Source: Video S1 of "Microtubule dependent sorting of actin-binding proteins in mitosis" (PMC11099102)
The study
The authors use a Septase-null (SepA-null) mutant of Dictyostelium discoideum, which lacks a serine-threonine kinase. Its cells become multinucleate and stay spread on the glass during mitosis instead of rounding up. The authors film where proteins involved in actin polymerization are located relative to the microtubule system in these cells.

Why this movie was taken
It follows one multinucleate cell from anaphase through division. The cell expresses GFP-ForBΔDAD (green; Formin B without its auto-inhibitory domain) and RFP-α-tubulin (red; microtubules, including spindles and the asters around centrosomes). Four panels, left to right: merge, Formin B, alpha-tubulin, bright-field. Live confocal imaging under a thin agarose sheet; unless otherwise indicated, the paper's images are average projections of z-planes. The printed clock runs from 0.00 to 2012.93 s; the first six frames are displayed slowly. Scale bar 10 µm.

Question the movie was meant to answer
Where is Formin B in the cell relative to the microtubules, and does its distribution change as the cell divides?

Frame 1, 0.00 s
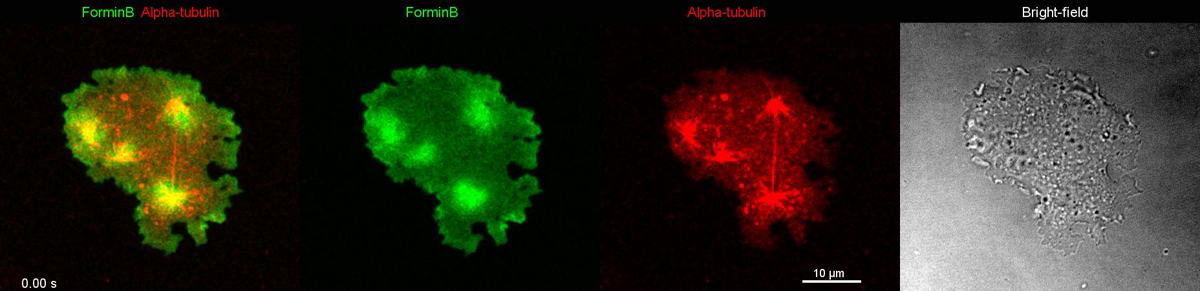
This Dictyostelium cell holds several nuclei in one cytoplasm and, lacking SepA, stays spread on the glass through mitosis. Each dividing nucleus builds a spindle between two centrosomes, which also send astral microtubules toward the cortex. In multinucleate cells, known work shows that furrows start at the cell border and grow inward between asters, so the asters help decide where the cortex protrudes and where it cleaves. Formin B nucleates and elongates unbranched actin filaments. Without its auto-inhibitory DAD, the GFP version should be constitutively open, so the movie shows where active formin collects, not necessarily where the native protein does, nor actin itself.

The cell is now in late anaphase: four asters are present, and one pair is joined by a thin central spindle about 15 µm long. The other two lie closer together and are probably the poles of a second spindle, although no clear bundle links them. Formin B already surrounds every aster as a diffuse cloud wider than the bright microtubule focus, yet the central spindle carries no enrichment. A weaker pool lines the lobed, ruffled border, where actin-driven protrusion is expected. No furrow is identifiable yet; the border's notches could simply be gaps between lamellae. The test is whether formin stays with the asters as cleavage begins.

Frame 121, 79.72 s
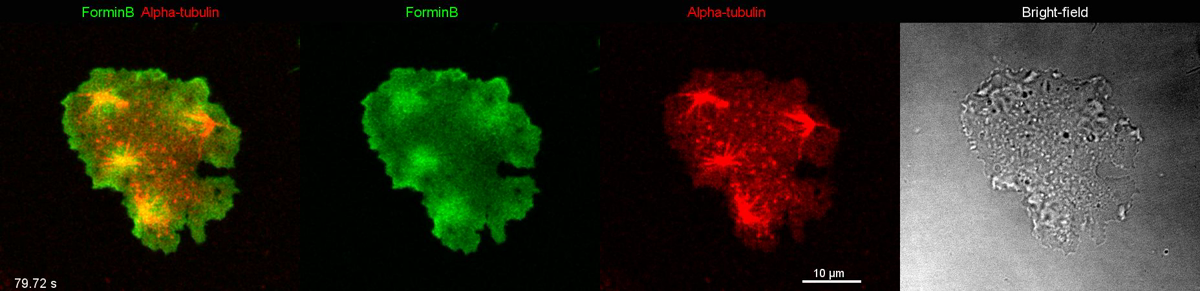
The cell has finished anaphase and is spacing its asters apart as cleavage approaches. The central spindle thins, bends and is gone by about 40 s, yet its two poles go on separating, from roughly 16 to 18 µm, and the other pair spreads from about 7 to 11 µm. With no visible spindle left to push, astral microtubules pulled by cortical dynein are the likely drivers, although this movie cannot show the motor.

Formin B's clouds travel with the asters, but a step behind. One upper aster outruns its cloud by about 2.5 µm at 40 s, and the cloud has caught up by 60 s; the lowest aster's cloud trails by about 2 µm and is centred again by 80 s. The other upper aster, a former spindle pole, has just run about 2.6 µm ahead of its cloud. The moving microtubule system thus seems to set where formin collects, with a delay of tens of seconds, rather than carrying it along its microtubules. The clouds are also fainter while the border stays bright, so bleaching alone is an unlikely cause.

Between the former spindle's poles, one border notch has deepened inward without obvious formin enrichment at its tip. It is now a plausible early furrow, though a persistent gap between lamellae remains possible.

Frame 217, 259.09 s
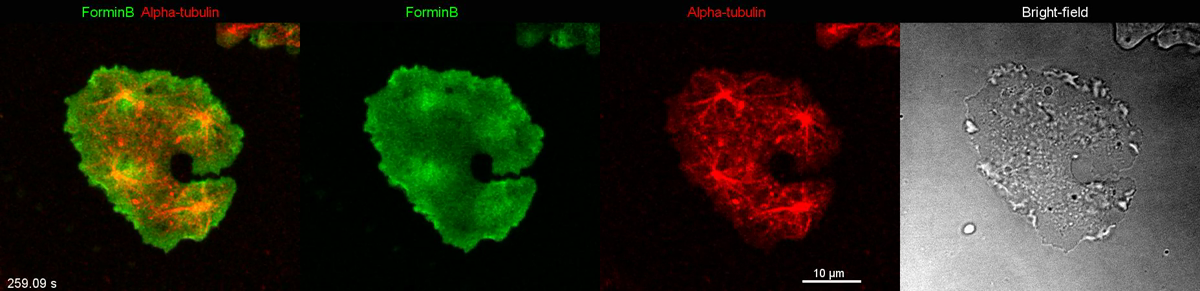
The cell has begun cleaving from one side, and the notch I hesitated over is now best read as a furrow. Its tip pushes roughly 4–5 µm inward between the two flanking asters. The lobes in front of those asters spread together and touch between about 120 and 160 s, closing the mouth over a small pocket, which then reopens as a slit while its inner end widens into a rounded bay. The shallower border gaps fill in, so it is not just another space between lamellae. Similar one-sided furrows are known from other multinucleate Dictyostelium cells (PMC9016623).

The asters meanwhile even out from roughly 10–18 µm apart to about 14–15 µm, mainly as the lowest moves about 10 µm into the lobe beside the furrow. Cortical pulling or mutual exclusion could do this. Their longer, more distinct microtubules suggest return toward interphase arrays.

Formin B follows these moves: the cloud left behind by the upper former pole rejoins it by about 120 s, and the lowest aster's cloud travels with it into its new lobe, fading on the way. Formin is clearest around the two asters farther from the furrow and along the lobe edges. It does not collect at the furrow tip, so ingression probably relies on other proteins.

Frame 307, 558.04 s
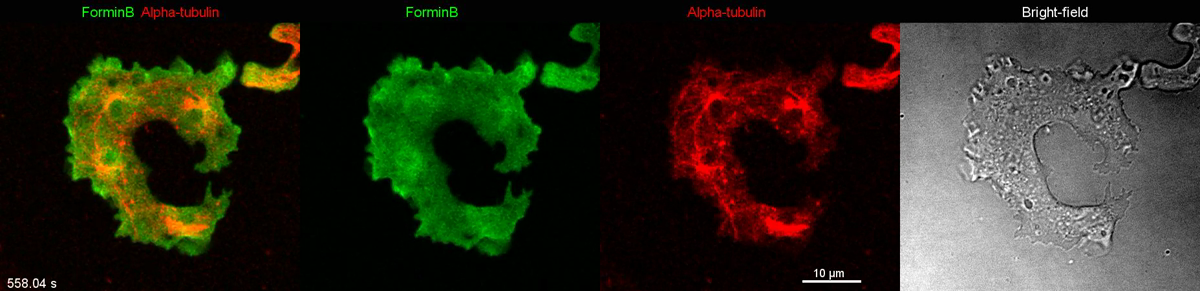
The cell is deepening its one-sided furrow. The inner end advances by about 6–7 µm in 300 s, about 1.3 µm/min, close to the 1.7 µm/min reported for other unilateral Dictyostelium furrows (PMC7349700), and the bay grows from about 5 to 14 µm long. Because the opposite border also moves outward by 2–3 µm, the cytoplasm between them thins only from about 14–15 to 10–12 µm. The flanking lobes touch briefly around 280–300 s but do not stay joined. They then draw apart, and the lower one narrows into spikes that are probably retraction fibres or filopodia.

The furrow margin stays smooth and lacks Formin B enrichment, while the outer border keeps its formin-rich ruffles. This strengthens the case for two cortical states: protrusive outside, retracting or contractile within. Myosin II and cortexillin, known from other Dictyostelium furrows, are candidates here but are not labelled. One formin-rich outer lobe also touches a neighbouring cell at about 540 s and parts again by 558 s.

All four asters remain outside the advancing bay. Formin's aster clouds flatten toward the cytoplasmic level, and some overlap round, microtubule-poor areas, probably nuclei, so part of the remaining signal may be perinuclear. The cell remains a single C-shaped cytoplasm.

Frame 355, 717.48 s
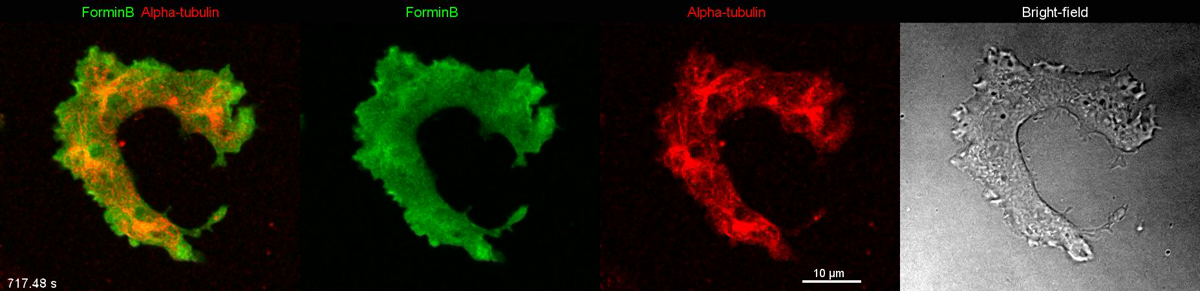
The cell is opening its furrow bay while still one crescent of cytoplasm. The inner margin at the closed end advances only about 2 µm in 160 s, slower than before, and the outer border opposite moves outward by a similar amount, so the bridge stays roughly 10 µm wide. Part of this "ingression" therefore looks like migration, with the outer cortex protruding and the inner cortex retracting behind it. The lower arm does thin, and its aster draws back about 5 µm toward the cell body.

The arm tips withdraw from each other. The lower tip is drawn into a thin stalk with a small formin-containing knob, probably held by adhesion, while the arm extends beside it as a blunt lobe. From about 640 s the upper arm builds a strongly Formin B-rich lobe on its outer side as its spur toward the mouth shrinks.

Formin around the asters is now barely above the cytoplasm, despite distinct microtubule arrays. The smooth inner margin still shows no enrichment, so formin tracks protrusion better than furrowing.

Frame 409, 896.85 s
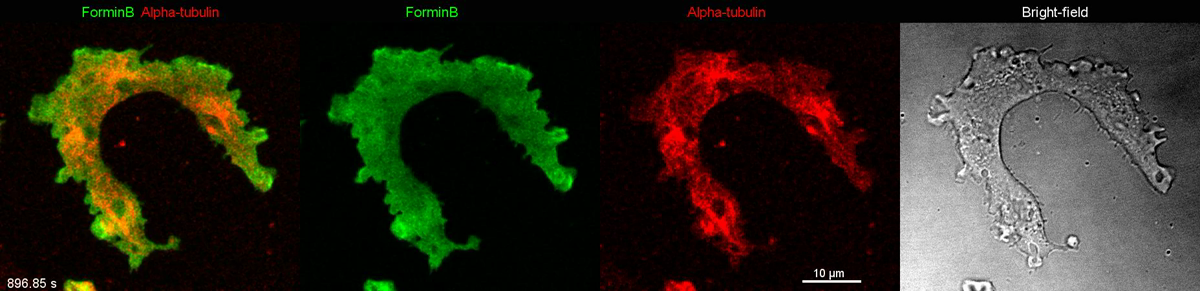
The cell's arms now pull away from each other, turning the C into an open arch, still one cytoplasm. The upper arm resorbs its spur and lengthens by about 10 µm, with Formin B concentrated at its advancing tip. The lower arm's stalk shortens, mostly after about 800 s, but keeps its small knob, as if adhesion at its end were giving way gradually, so the mouth widens from roughly 8 to 19 µm.

A waist also appears between the lower arm's aster and the next one, narrowing from about 8–9 to 5–6 µm, mostly by about 840 s. The outer border there withdraws between formin-rich lobes, yet the indentation itself shows no enrichment. Its position suits a second cleavage site, though traction could simply be stretching the arm.

The inner margin and the outer border around the closed end both shift outward by a few micrometres, again suggesting migration. Nuclei now lie beside several asters without extra formin, so a perinuclear pool, if there was one, is not kept at this stage.

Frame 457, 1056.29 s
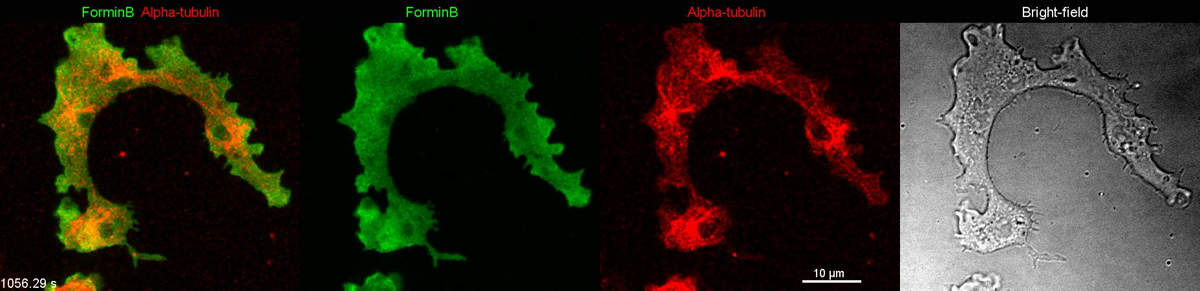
The cell is now pinching off its lower arm as a segment with one nucleus and one aster, which makes the waist a convincing second cleavage site. The neck thins from about 5–6 µm to 2–3 µm by 976 s, then to roughly 1–1.5 µm, mainly because the outer border indents. Microtubules cross it early but are sparse by the end, and it is still unbroken. In other multinucleate Dictyostelium cells, too, the final constriction can form to the side of the first furrow's path (PMC7349700).

The segment builds a broad, Formin B-rich lobe on its outer side, while its bay side bears short spikes and its tip a thinning tail, the remnant of the stalk. The asters flanking the neck separate from about 14 to 20 µm, so traction probably assists cleavage. Formin again marks lobes beside the cleft, not the neck itself.

The bridge between the two upper asters also narrows, from about 5–6 to 2.5–3 µm, with microtubules running along it. This may be a third cleavage site.

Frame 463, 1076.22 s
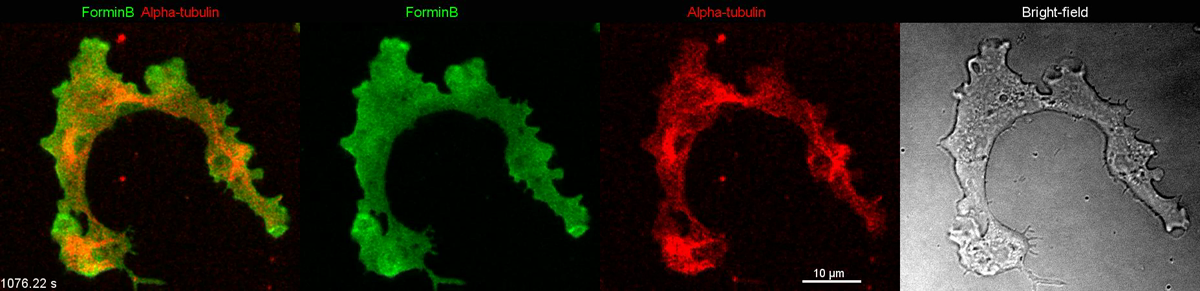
The cell is holding both cleavage sites without severing either, while its lobes protrude beside them. At the upper bridge, the segments stay joined by a strip about 2.5–3 µm wide. It does not measurably thin in these 20 s, and microtubules still converge on it from the neighbouring aster. The arm's outer lobe, however, swells into a rounded, Formin B-rich protrusion that slightly overhangs the notch.

The lower segment does the same: its formin-rich lobe spreads about 2 µm toward the main body and meets a spur there, closing the outer cleft's mouth over a small pocket beside the still-intact bay-side neck. This closure is protrusion rather than ingression, and whether the two edges fuse or merely touch cannot be told. Formin again marks the lobes and the upper arm's tip, not the bridge or neck, consistent with local actin assembly at protrusions. The whole cell's apparent displacement is a field shift, not migration.

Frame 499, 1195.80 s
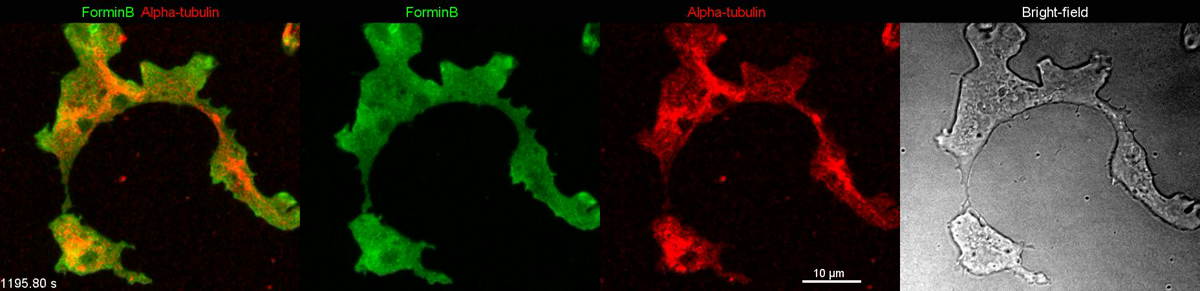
The cell is now near abscission of its lower segment, but through a changed link. The original bay-side neck thins until Formin B no longer shows it by about 1116 s, opening the enclosed pocket into the bay. The main body then holds the segment chiefly by the formin-rich lobe that had met it; bright-field keeps only a fine strand along the old neck's course. This new link collapses from about 2 µm at 1116 s to under 1 µm by about 1155 s, and becomes a thread about 5 µm long. The main body withdraws from the segment, so traction probably does much of this final stretching. Microtubules reach into its tapering end until about 1155 s. By the end the thread has no Formin B enrichment or clear microtubule bundle, and still appears intact.

The upper bridge stays about 2.5 µm wide while a second constriction, down to about 1.5–2 µm, develops farther along the arm, closer to the outer aster. Microtubules run through it. Between the two lies a formin-rich lobe with microtubules but no evident aster, so the final cut could fall on either side.

The main body keeps two nuclei and two asters about 7 µm apart, with no furrow between them. Formin B again brightens patches on protruding lobes, particularly the one extending beyond the field, rather than the narrowings.

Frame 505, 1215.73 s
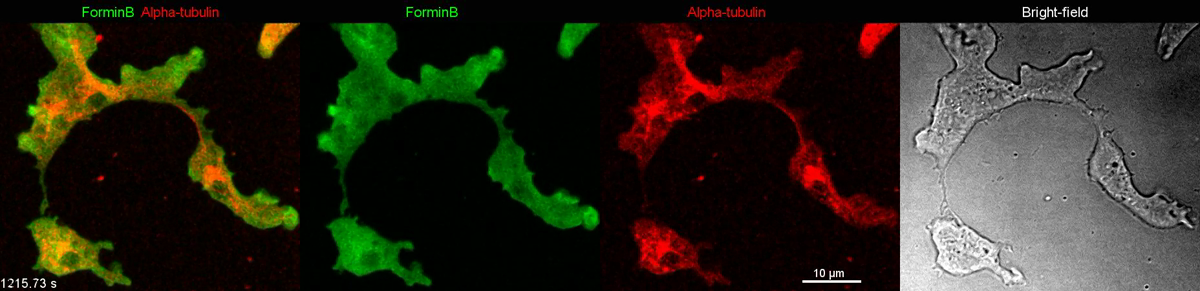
The cell now shifts its upper cleavage toward the constriction nearer the outer aster, which makes that the likelier cutting site. Within 20 s this narrowing goes from about 2 µm to 1–1.5 µm, while the first bridge stays roughly 2.5 µm wide. The intervening lobe would then stay with the main body. Opposing traction may help, since the lobe extends its Formin B-rich tip outward by about 3 µm as the outer segment becomes more clearly separated.

A thin microtubule bundle runs along the bay side of the narrowed neck, where Formin B is no stronger than in the adjacent cytoplasm. These are probably astral microtubules crowded together by the constriction rather than a surviving central spindle, which disappeared long ago.

The lower segment remains tethered by its formin-poor thread, which is drawn out from about 5 to 7 µm without a visible break. Formin B still favours advancing lobes and the outer arm's tip over either cleavage site.

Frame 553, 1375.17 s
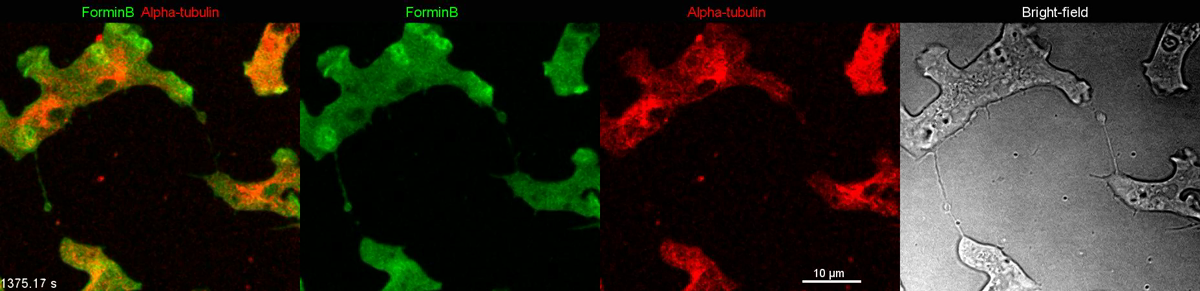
The cell completes the second narrowing where expected, at the constriction nearer the outer aster. The neck collapses into a thread between about 1235 and 1295 s, and its microtubule bundle disappears over the same period, retracting or depolymerizing. The daughters then pull apart, drawing the upper thread to roughly 13 µm and the lower one to about 15 µm. Both carry a small, formin-containing bead, probably trapped cytoplasm, and both still look continuous in bright-field. Migration thus does the late stretching, but final abscission is not shown.

The intervening lobe stays with the binucleate main body. Its old bridge broadens as protrusions fill the outer notch, with Formin B lining their edges at about 1335 s, so that earlier constriction regressed rather than cutting.

Formin B stays low in the threads but marks the daughters' active fronts. By the end it also forms curved or ring-like patches in the main body, away from its asters, possibly ruffles or macropinocytic cups.

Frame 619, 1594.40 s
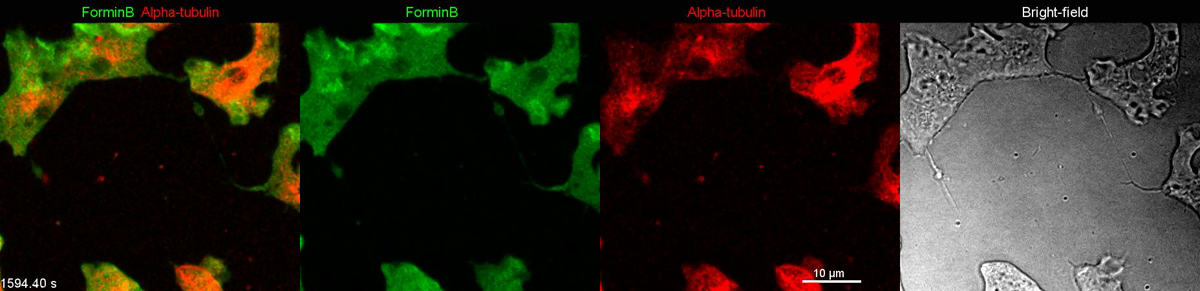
The cell now severs its link to the lower daughter. Their thread still reaches the daughter at about 1555 s and parts by about 1574 s; the bead then recoils roughly 2 µm, and about 6 µm by 1594 s, trailing a free end, so tension from migration probably breaks this thread. The upper thread holds: as the daughter departs, it pulls out a long bent tail, and a fine strand can still be traced from the bead to that tail in bright-field and, as a faint dotted line, in Formin B.

The upper arm meets a neighbouring cell at about 1475 s, with Formin B bright at its tip. That enrichment then fades and the arm withdraws into a thin strand. This is probably an adhesive contact being stretched, not another cleavage; the cells keep different tubulin levels, giving no sign of fusion.

In the main body, two formin-edged lobes close a border notch between about 1435 and 1475 s, leaving a bright patch that soon disperses. This supports a ruffle or macropinocytic closure for the earlier curved patches.

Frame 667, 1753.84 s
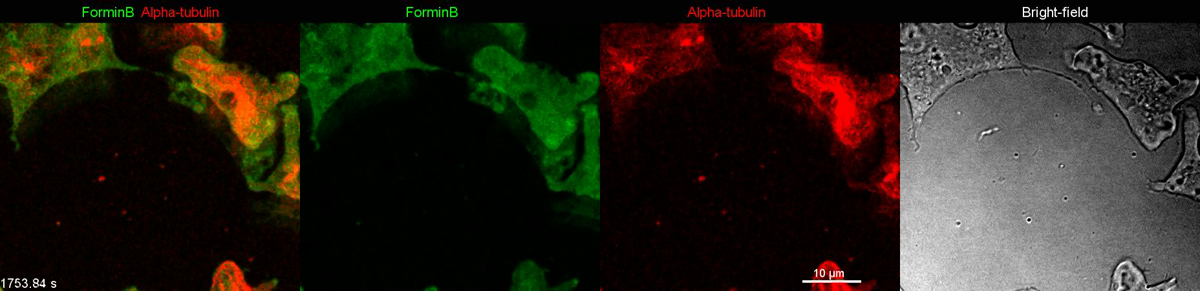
The divided cells now behave like interphase cells, clearing division remnants while using Formin B for protrusion. The main body reels in the lower thread's bead by about 1634–1674 s, leaving a formin-containing spike. The upper link persists: its Formin B is reduced to dots, but bright-field still shows stretches of a fine strand from the stationary bead toward the daughter, which shortens the tail it had drawn out.

The upper daughter advances a Formin B-rich front toward the tubulin-bright neighbour. They touch by about 1674 s, and formin is strongest there at about 1674–1694 s. It fades from 1714 s and is gone by about 1734 s, suggesting transient local actin assembly rather than fusion.

Inside the main body, a formin ring 5–6 µm across forms beside, not on, the asters by about 1654 s, narrows to a short streak by 1714 s and then disperses. A matching bright-field fold supports a closing macropinocytic cup. The main body's radial microtubule arrays carry no matching formin clouds, and no furrow appears between them. Faint doubled outlines at the end reflect image displacement, not new lamellae.

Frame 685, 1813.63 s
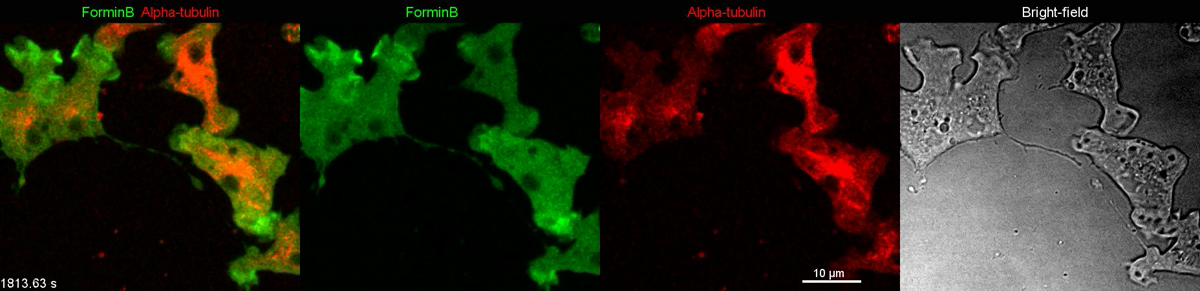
The cells keep moving as independent interphase cells and assemble Formin B where fronts advance. The tubulin-bright neighbour gathers formin in a band across its lower end at about 1773 s. It then pushes out a lobe, and by 1814 s it meets what is probably the upper daughter, with formin brightest at the junction. The neighbour's dense microtubule bundle stays mostly behind this patch.

A second tubulin-bright cell presses against the neighbour's other side by about 1794–1814 s without comparable enrichment. Contact alone therefore does not seem to recruit formin; active protrusion probably matters more.

The main body carries formin-rich crowns on its outer lobes, while its smooth border facing the cell-free space has none. Its microtubule arrays still lack matching formin clouds, and no furrow appears.

The upper link still bridges the separating cells: a taut, fine strand runs in bright-field from the bead to the daughter, with almost no formin in it. It may be only a residual membrane tether.

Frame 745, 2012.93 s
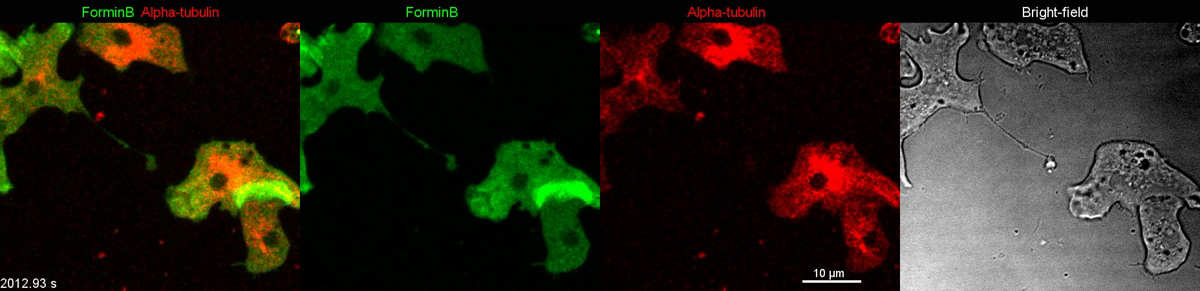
The cells finish separating and stay motile, assembling Formin B mainly at one contact. Where the tubulin-bright neighbour meets the probable upper daughter, formin persists for about 200 s. The bright area shrinks by roughly a third around 1913–1933 s, then spreads by 2013 s into a curved band about 10 µm long around the daughter's end. The neighbour is probably pushing a lamella or phagocytic-like rim against it, but no engulfment or fusion is shown. Formin at a contact can thus be renewed for minutes. The second tubulin-bright cell draws out a formin-poor tail and detaches by 1973 s, so contact or retraction alone does not suffice.

The main body withdraws, straightening its thread by about 1913 s. After 1973 s the bead moves about 6 µm toward it, with no strand to the daughter visible, so the upper link now looks severed.

The main body's microtubule arrays still lack formin clouds: active Formin B surrounded asters in late anaphase, then favoured protruding or contacting cortex over furrows and threads.

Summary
This multinucleate cell divides by one furrow cutting inward from its border between asters and then by its parts crawling apart. At 0 s, in late anaphase, it had four asters, each surrounded by Formin B, and one visible central spindle, which disappeared by about 40 s. As the asters moved apart, their formin clouds followed them. The one-sided furrow was convincing by 259 s and deepened to about 558 s. The cell then opened into a C and, by about 900 s, an arch, with protrusion outside and retraction inside.

Two further constrictions isolated the lower and upper segments; final cuts away from the first furrow's path are known in such cells (PMC7349700). Their links collapsed into threads at about 1116–1155 s and 1235–1295 s, the lower one after a protruding lobe had met the main body beside the original neck. The lower thread parted between about 1555 and 1574 s; the upper was still traceable at 1814 s and looked severed by about 2013 s. The products were two apparently mononucleate daughters and a main body that kept two nuclei. Migration probably stretched and broke the threads. By then Formin B marked advancing lobes, curved ruffle-like patches and a cell contact. Myosin, cortexillin and actin were not labelled, so how force was made remains inferred.

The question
Formin B occupied diffuse clouds around all four asters in late anaphase, wider than the microtubule foci, plus a weaker border pool; the central spindle was not enriched (0 s). When an aster moved, its cloud trailed by about 2–2.6 µm and caught up within some 20–40 s (0–120 s). The clouds faded from about 80 s and were barely above cytoplasm by 717 s, although microtubule arrays persisted. Formin B then favoured protruding lobes (1076 s) and a cell contact (2013 s), without enrichment in furrow margins, necks or threads.

The movie answers clearly for this one cell that formin's position follows the asters at first and that its distribution then changes, but it answers only partly overall. It starts in anaphase, the construct lacks its auto-inhibitory domain, and thickness could affect intensities; bleaching is a weak explanation, since the cell's average formin signal hardly fell while the clouds faded. It shows neither native Formin B nor causation.

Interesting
1. Formin B followed moving asters with a lag and later left them while microtubules remained. In a companion movie of another such cell, asters also outran clouds that then followed. Cortexillin-free zones likewise move with asters in other septase-null cells, and short-lived actin patches form there (PMC9016623), so asters may reset a patch of cortex that formin joins only during mitosis. Confidence: high for the following and the loss, low for the cause. Test: film full-length Formin B with cell-cycle and cortex markers, and depolymerize microtubules in anaphase.

2. One upper constriction regressed while another, nearer the outer aster, became the cut, and at the lower site a formin-rich lobe met the main body across the cleft. Local protrusion may compete with cleavage and choose its site. Confidence: moderate for the sequence, low for the mechanism. Test: image myosin II and cortexillin, and inhibit protrusion locally.

3. Formin B persisted as a contact band for about 200 s, ending about 10 µm long, whereas another contact lacked it. This could be a pushing lamella or phagocytic-like rim. Confidence: high for the enrichment, low for its function. Test: label actin and membrane, mix differently labelled cells, and compare Formin B-null cells.

